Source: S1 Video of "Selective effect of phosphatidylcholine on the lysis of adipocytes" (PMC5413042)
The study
Injections of a PPC plus DC formula are used to reduce local fat deposits, but it is unclear what each component does. The authors apply PPC or DC separately to cultured mouse 3T3L1 preadipocytes and to adipocytes differentiated from them, and inject them into rat fat pads.

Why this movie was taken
It is one of four live films (preadipocytes or adipocytes, each with PPC or DC). This one shows undifferentiated 3T3L1 preadipocytes with 0.025% PPC, added from an ethanol stock, for eight hours (the related figure legend says 0.03%). It is a single grey panel from a confocal microscope, which looks like transmitted light with relief contrast; no fluorescent marker is mentioned. The paper identifies white dots as lipid vacuoles only in the adipocyte films. There are 186 frames; the interval is not stated, and no clock is printed. The scale bar is unlabelled; the related figure uses 20 µm, probably the same here.

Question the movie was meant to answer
Do preadipocytes change in appearance, attachment or number during eight hours with PPC, and if so, how and when?

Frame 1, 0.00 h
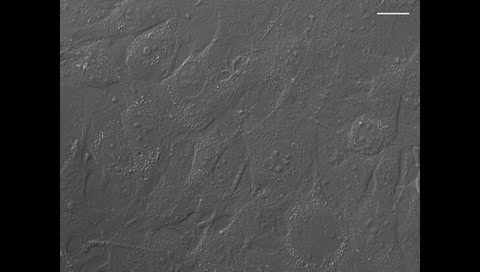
3T3L1 preadipocytes are fibroblast-like mouse cells committed to the fat lineage. Until hormones trigger differentiation, they normally stay flat, hold the substrate through integrin adhesions and actin bundles, and store little lipid. Here they form a nearly continuous, well-spread sheet: thin cytoplasm gives little relief, and fine ridges and folds probably mark overlapping cell edges or stress fibres. Smooth oval nuclei mostly contain distinct nucleoli, and refractile granules crowd around several of them, as in the neighbouring cells of the close-up. These granules could be lysosomes, endosomes, mitochondria or small lipid droplets; without a marker, the contrast, which comes from refractive-index gradients, cannot tell them apart.

The experiment asks what PPC does without its detergent partner. Phosphatidylcholine is a bilayer-forming membrane lipid, so from ethanol it probably disperses as vesicles or aggregates that cells could bind or engulf, rather than dissolving membranes as a bile salt can. Slow injury might still follow from lipid overload, its breakdown products or the ethanol.

At this starting point the cells look intact and attached, with no widespread rounding, blebbing or detachment. One compact, granule-rimmed profile stands out, about 25 µm across if the bar is 20 µm; the nucleoli inside it mark a nucleus ringed by granules, so its size does not show that the cell itself has rounded. Another cell has granules around a smooth centre at least as wide in which no nucleoli are clear.

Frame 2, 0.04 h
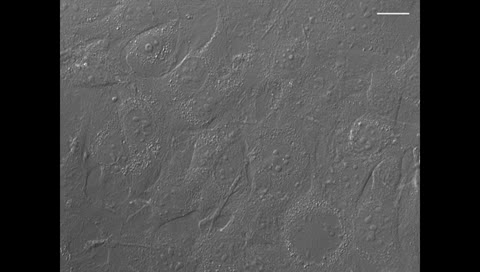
The preadipocytes stay spread and attached over these first two to three minutes, while the contents of their cytoplasm keep moving. Granules around the paired nuclei and in the cell with the prominent ring-shaped nucleolus have shifted within their clusters, yet the clusters remain beside the same nuclei. This probably combines Brownian jostling with motor-driven transport along microtubules, which is ordinary in living fibroblast-like cells and needs no PPC effect. Nucleoli and some cell margins look crisper, but a small focus change could explain that.

The compact cell noted earlier now has a looser, more open granule rim, which gives no support to progressive rounding, though focus may contribute. No blebbing, swelling or cell loss is visible, so PPC is not causing rapid, detergent-like lysis here; slower injury remains possible.

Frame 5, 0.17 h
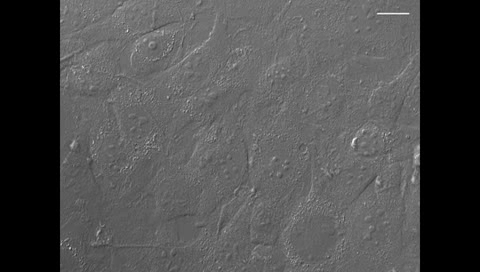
The preadipocytes are remodelling their edges while the sheet stays attached. Near the compact cell, a neighbour's short margin becomes a long continuous edge within about five minutes, and folds between the central cells rearrange from frame to frame. Actin-driven ruffling and lamellar movement probably cause this, as in untreated fibroblasts, so it need not be a PPC response.

The compact cell changes more steadily: beside its nucleus, one side of the granular rim thickens into a smooth, high-relief crescent while granules gather on the opposite side. Its border may be retracting and thickening, or a fold may be piling up there. Relief contrast brightens only slopes that face one way, so a one-sided bright crescent shows a steep slope but not that the cell thickened on that side alone. In the cell with the ring-shaped nucleolus, the granules spread from a cluster into an arc around the nucleus, suggesting transport.

Nuclei and nucleoli persist, with no blebbing or detachment. Without an untreated control, these changes are not evidence of toxicity.

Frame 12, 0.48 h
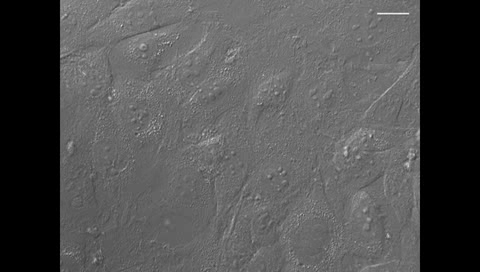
The preadipocytes are still crawling and reshaping within an attached sheet, and the compact cell has stopped looking like one that is rounding up. Its smooth crescent breaks down to a small lump within about ten minutes, while its granules settle into an arc on one side and the surrounding cell body looks broader. The crescent I suggested might be a retracting border was therefore more likely a transient fold or ruffle.

Other cells shift their contents and edges. A nearby margin straightens into a taut line, probably under actomyosin tension. The cell with the ring-shaped nucleolus becomes wedge-shaped, with granules gathering to one side. Near the paired nuclei, granules condense into a tighter cluster as a smooth, granule-poor area widens beside them, probably thin spreading lamella.

The large cell with a granule-ringed clear centre shows no obvious nucleoli, and that centre narrows; early mitosis is possible, but so is focus. No blebbing or detachment is evident after half an hour in PPC.

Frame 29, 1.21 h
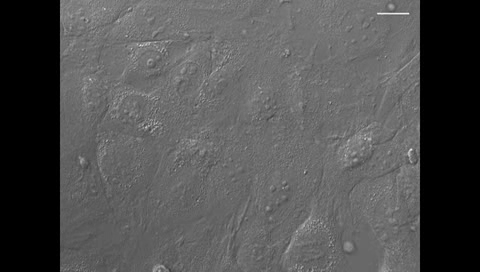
The granule-ringed preadipocyte begins to contract and pulls away from its neighbour. A smooth gap, probably bare substrate, appears between them by about 0.95 h and widens within the last ten minutes. The ringed cell narrows to a point with a steep, high-relief margin, as expected if actomyosin contraction outpaces adhesion there. Its centre still shows no clear nucleoli, and ridges have come and gone inside it since about 0.65 h, which could be condensed chromosomes. Mouse fibroblasts disassemble their nucleoli as mitosis begins (PMC3347620), and adherent cells dismantle focal adhesions and round up at that point (PMC9106588), so early mitotic rounding explains this at least as well as stress.

The compact cell is contracting again: after about 0.95 h its lump disappears and its granules draw into a dense oval around still-visible nucleoli. My view that it had stopped rounding was premature. The cell with the ring-shaped nucleolus remains spread, its granules now lying along a straight, taut margin.

Blurred round bodies appear, including one in the gap; they could be PPC aggregates, cell fragments or floating debris. Most cells remain attached with recognisable nuclei, so this could be division, early PPC stress or ordinary migration.

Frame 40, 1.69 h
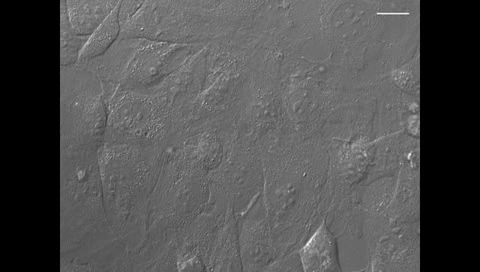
Two preadipocytes in separate parts of the sheet are losing spread area while most others stay flat. The ringed cell contracts fastest up to about 1.4 h, then more slowly, becoming a thick, pointed body with steep margins. Rounded lumps lie in a row across it without a clear nuclear outline; they could be nucleoli or condensed chromosomes, so mitotic rounding remains possible. Thin strands briefly span the gap beside it, probably retraction fibres left where adhesions held. The gap itself does not keep widening, so neighbouring lamellae may be creeping in. Across the sheet, another cell shortens into a smooth spindle within about five minutes after 1.60 h, abruptly enough to suggest that tension overcame its adhesions.

The compact cell has not rounded further; its granules loosen while a taut process strengthens toward a granular round body that arrived around 1.4 h, possibly a rounded cell. The smooth body in the gap probably drifted away, which favours floating material.

Nucleoli persist elsewhere and most cells stay attached, without obvious blebbing. Retraction in separate places fits weakening adhesion or rising contractility, but cell division, PPC, ethanol and ordinary motility all remain possible causes.

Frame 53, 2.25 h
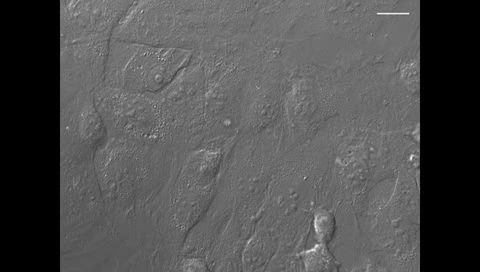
The contracted ringed cell abruptly divides in two, while two other contracted cells recover their spread area. A faint transverse band crosses its middle at 1.86–1.95 h, as a plate of aligned chromosomes would. The cell keeps its pointed form until 2.12 h, becomes a blunt, thick column at 2.16 h, and by 2.21–2.25 h is two cell-sized lobes joined by a narrowing waist. An actomyosin ring closing in cytokinesis could produce this within about five minutes. At 2.16 h a curved band lies near the tip of the upper end, roughly parallel to the coming waist, and could be one separated chromosome set; without a DNA label this stays a guess, and a contracting cell squeezing out a cytoplasmic lobe is the main alternative. Strands still tether the upper lobe to its former attachment.

The compact cell loses its taut process and condenses by 1.86 h, then flattens again, while the short spindle also spreads back into a low, long-edged profile by about 1.90 h. Adhesion can evidently recover here, and persisting nucleoli elsewhere argue against widespread lysis; reversible contractility, with or without PPC, explains these two cells better than progressive detachment.

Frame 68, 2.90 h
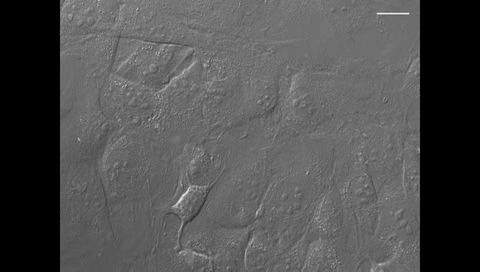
The dividing cell finishes cytokinesis, and its two daughters settle back into the sheet. The waist between the lobes thins by 2.34 h, the upper lobe flattens and turns granular, and by 2.90 h two separate, low, granular cells lie where the ringed cell had been. Two cell-sized lobes that both respread fit daughters rebuilding adhesions after an actomyosin ring cut them apart, much better than a squeezed-out lobe. The contraction that began near 1.2 h was therefore probably mitotic rounding, about an hour before the furrow, so at least one preadipocyte can divide in PPC.

Another cell, below its granule-rimmed neighbour, is now pulling in. Its side margin detaches by 2.59 h, and after 2.77 h it shortens quickly into a thick body with concave edges, trailing a thin tether and retraction fibres. It could be rounding for division too, or simply retracting; its fate should decide. The ring-nucleolus cell stays spread, and nucleoli persist around it without lysis.

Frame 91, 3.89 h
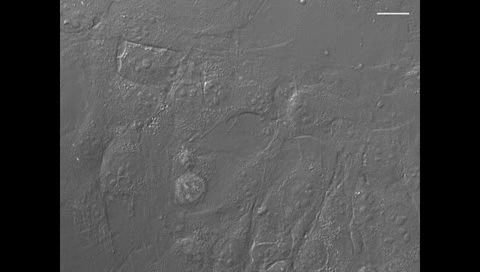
The retracting preadipocyte completes its rounding and then probably dies, instead of dividing. It draws into a smooth, steep-sided sphere by about 3.2 h, while its retraction fibres thin and break into beads as the last adhesions fail. From about 3.50 to 3.68 h the sphere swells, its diameter rising from about 15 to 17.5 µm if the bar is 20 µm. Between 3.68 and 3.72 h, a single step of under three minutes, it loses nearly half its relief, leaving a pale, granular disc about as wide that persists to 3.89 h. Edges elsewhere stay equally crisp across that step, so focus alone is unlikely. Membrane rupture explains this best: swelling precedes rupture in necrotic death (PMC3513597), and soluble proteins then leak out, removing the refractive difference from the medium. No cleavage furrow forms, so the mitotic rounding I offered as an alternative is now unlikely.

The granular neighbour above it also shrinks to a small lump, possibly a second dying cell. Other cells keep their nucleoli, while margins bow into taut concave arcs around a smooth area. This is local death, and one event cannot establish PPC as the cause.

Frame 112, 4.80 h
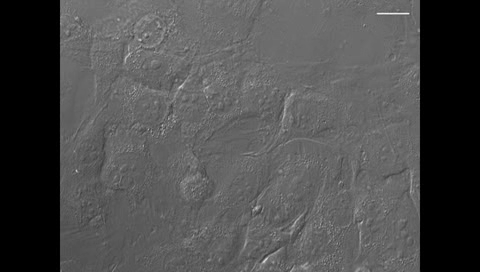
The sheet is still remodelling locally without a general loss of cells. Beside the ring-nucleolus cell, a neighbour's nucleus becomes conspicuous: nucleoli already visible there by about 4.2 h turn into compact bright dots, and a sharp round outline about 18 µm across appears around them between 4.32 and 4.67 h, flanked by granules. Injury, a thickening cell or a small focus change could each make a nucleus stand out like this. The ring-nucleolus cell loses its straight, taut border from about 4.1 h, before that outline sharpens, and bows inward where the neighbour's nucleus lies, probably because edge tension or attachment changed; its own nucleolus persists.

The probably dead disc shrinks slightly and turns more finely granular without respreading, which fits a collapsing remnant. The lump above it has become a smoother, tapered process, so my suggestion of a second death is now weaker. Fine lines, probably folds or actin bundles, cross the smooth area under the concave arc, suggesting thin lamellae are spreading there. The large cell to the left of the disc loses its long trailing edge but stays attached. Injury and recovery coexist, with no sheet-wide PPC lysis.

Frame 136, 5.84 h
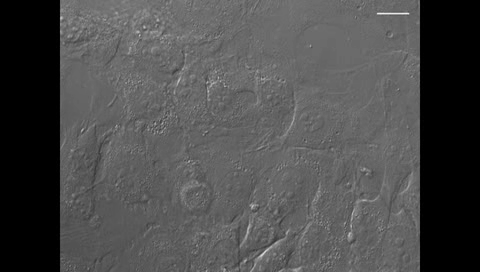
The preadipocytes continue to exchange retraction for spreading, with one clear new gap in the sheet. Beside the large oval cell, a smooth round opening appears by 5.15 h; the granular cell below it then withdraws its upper margin, which becomes a sharp, angular concave edge by 5.66 h and changes little afterward. Actomyosin tension between remaining adhesions probably sets that shape. A refractile clump at the gap could be cell debris or a PPC aggregate.

Elsewhere, the arc over the large oval cell flattens after 5.49 h, and the concave edge bordering the smooth central area fades as that area fills with fine folds, supporting lamellar spreading. A rounded notch forms within the granular cells above.

The probable dead disc shows a smooth rim around a granular centre and stays round without respreading, consistent with an inert remnant. The conspicuous nucleus beside the ring-nucleolus cell loses its outline among spreading granules while its bright dots remain, so flattening or defocus now looks as plausible as injury. Nucleoli persist in many cells, without widespread loss.

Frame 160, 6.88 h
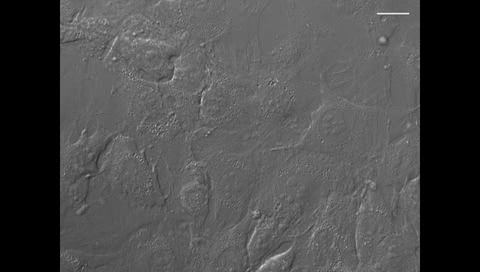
Spreading now closes gaps faster than retraction opens them across much of the sheet, so many of these preadipocytes still have working adhesion and probably actin-driven protrusion after almost seven hours in PPC. The granular cell beside the large oval cell loses its sharp concave edge by 6.01 h and extends toward the refractile clump, filling the gap within about ten minutes. The oval cell's arched border fades after 6.53 h, and fine folds replace the rounded smooth area higher in the sheet, which fits thin lamellae advancing there.

Retraction shifts elsewhere. In the granular group near the ruffled edge of the sheet, one cell gains a steep lower border by 6.88 h, perhaps early rounding. The large cell left of the probable dead disc develops a taut margin facing it, while its other neighbour pulls out a narrow process.

From about 6.3 h, a long spindle-shaped outline that tapers to a tail takes in both the disc and the granular body above it. The disc inside keeps its round form, roughly 18 µm wide, so a neighbour spreading over or around a remnant explains this better than the disc respreading. Fibroblasts can engulf dead cells (PMC5712531), but this view cannot show whether the disc lies inside, above or below that cell. Nucleoli remain visible in many cells.

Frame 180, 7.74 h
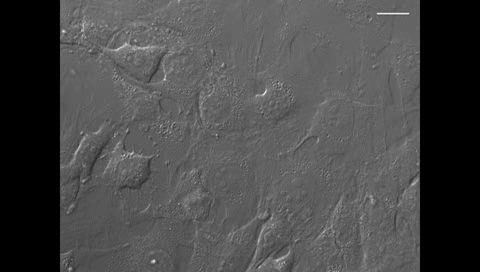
Contraction again outpaces spreading on one side of the sheet, so the recovery I described by 6.88 h was not lasting there. The large cell left of the disc draws in its upper margin from about 7.18 h, mostly by 7.44 h, becoming a compact polygon with pointed corners. Bead-like remnants along its former border look like broken retraction fibres, suggesting that actomyosin tension overcame some adhesions while others held. Its left neighbour narrows too.

In the upper granular group, small notches merge into one taut edge by 7.61 h, leaving a triangular cell with a visible nucleus. My suggestion of early rounding now looks less likely, as its corners remain anchored. A sharp crescent appears beside a granule-ringed cell in the upper middle of the sheet, perhaps a local lamellar opening.

The disc stays round until about 7.44 h, then becomes broader and angular as granular cytoplasm appears on one side of it. It shows no nucleoli of its own, so movement of the surrounding cell over a remnant is the likelier cause, though respreading cannot be excluded. Below it, a nucleus with one very bright nucleolus comes into view after about 7.4 h, so a thin cell lies in that smooth area. Most cells remain attached nearly eight hours into PPC.

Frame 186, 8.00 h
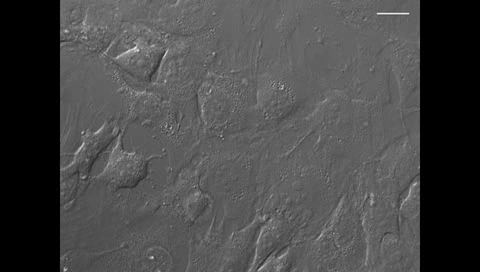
Spreading closes some of the small gaps as the film ends, while contracted cells stay anchored instead of lifting off. The crescent beside the granule-ringed cell in the upper middle vanishes by about 7.87 h, consistent with my suggestion of a local lamellar opening that soon resealed. In the upper group, the triangular cell loses much of its taut upper edge, and its right-hand neighbour advances until the two borders nearly meet; actin-driven protrusion probably does this. The cell beneath tightens into a concave margin. Below the disc, the thin cell with the bright nucleolus shows fine granular cytoplasm and a sharp nuclear outline, with only a small smooth gap beside it.

The polygonal cell remains compact, holding on by narrow processes and beaded strands, one now close to or touching its left neighbour's tip. The disc contracts to a small, diamond-shaped body with a thin line above it and granular cytoplasm beside it; a remnant pulled or squeezed by neighbours fits its earlier loss of relief best, though a tethered living cell remains possible.

Over eight hours in PPC, these preadipocytes showed local retraction, one probable division and one probable death, but most stayed attached with visible nuclei. That argues against widespread lysis; subtler effects would need an untreated control.

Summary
3T3L1 preadipocytes hold a flat sheet by balancing actin-driven spreading and substrate adhesion against actomyosin contraction. At 0.00 h the sheet was nearly continuous, and for half an hour granules and edges rearranged without rounding. From about 1 h, individual cells retracted and opened gaps. One contracted cell, which had shown no clear nucleoli, became two lobes at 2.16–2.25 h and two flat, granular cells by 2.90 h, so it probably divided.

A second cell retracted from about 2.6 h and became a sphere by about 3.2 h. It swelled from about 15 to 17.5 µm across, then lost nearly half its relief between 3.68 and 3.72 h, leaving a pale disc. Membrane rupture explains this best. The disc changed shape after 7.44 h, but from about 6.3 h another cell's outline had surrounded it, so neighbours could have deformed a remnant. Between 5.84 and 6.88 h, spreading closed several gaps. Contraction then returned on one side, leaving compact, tethered polygonal cells at 8.00 h. Most cells stayed attached, many with visible nuclei. Actin, myosin and adhesions are inferred from shape, since nothing was labelled.

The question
The movie answers this partly. Appearance changes, but locally and often reversibly: steep-edged, contracted cells are more evident at 8.00 h than at 0.00 h. Attachment weakens in places, as the retracting cell at 2.90 h shows, yet most cells remain attached at 8.00 h. Number shows no obvious sheet-wide fall. One probable division (2.16–2.90 h) and one probable death (3.50–3.72 h) were seen, but overlapping cells and field edges prevent a reliable count. Widespread lysis within eight hours is therefore unlikely. This agrees with other work in which PPC for 24 h lowered the viability of 3T3-L1 adipocytes but not of fibroblasts (PMC6453443). Gaps, retraction and mitotic rounding also occur in the same paper's preadipocyte film with DC, so they are not specific to PPC. That film is not an untreated control. Without one, or an ethanol control, the movie cannot assign the retractions or the death to PPC, and it cannot exclude later or subtler toxicity.

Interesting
1. The dividing cell contracted for about an hour before its furrow appeared. Three dividing cells in the DC film took about 0.8–0.95 h from retraction to furrow, so this one case gives no sign of slow mitosis. Those three became spheres first, whereas this cell stayed pointed and tethered. PPC might leave adhesions stronger during mitotic rounding, or its crowded neighbours might simply have held it. I am fairly confident of division, but not of any PPC effect. Histone and paxillin labels with vehicle controls would test this.

2. The rounded cell swelled, then lost its relief in one step of under three minutes, and its remnant was later surrounded by another cell's outline. It could be a ruptured cell being covered or engulfed by a neighbour, as fibroblasts can do (PMC5712531), or a damaged cell that partly recovered. My confidence in death is moderate, and in engulfment low. Propidium iodide with a membrane-targeted fluorescent protein would separate these.

3. Gaps opened and resealed, while some contracted cells kept beaded tethers at 8.00 h. This could mean fluctuating contractility with adhesion largely preserved. I am confident of the reversibility, but not of the mechanism or of PPC's role. Paxillin and actin imaging, traction force measurements and a myosin inhibitor, with and without PPC, would test it.

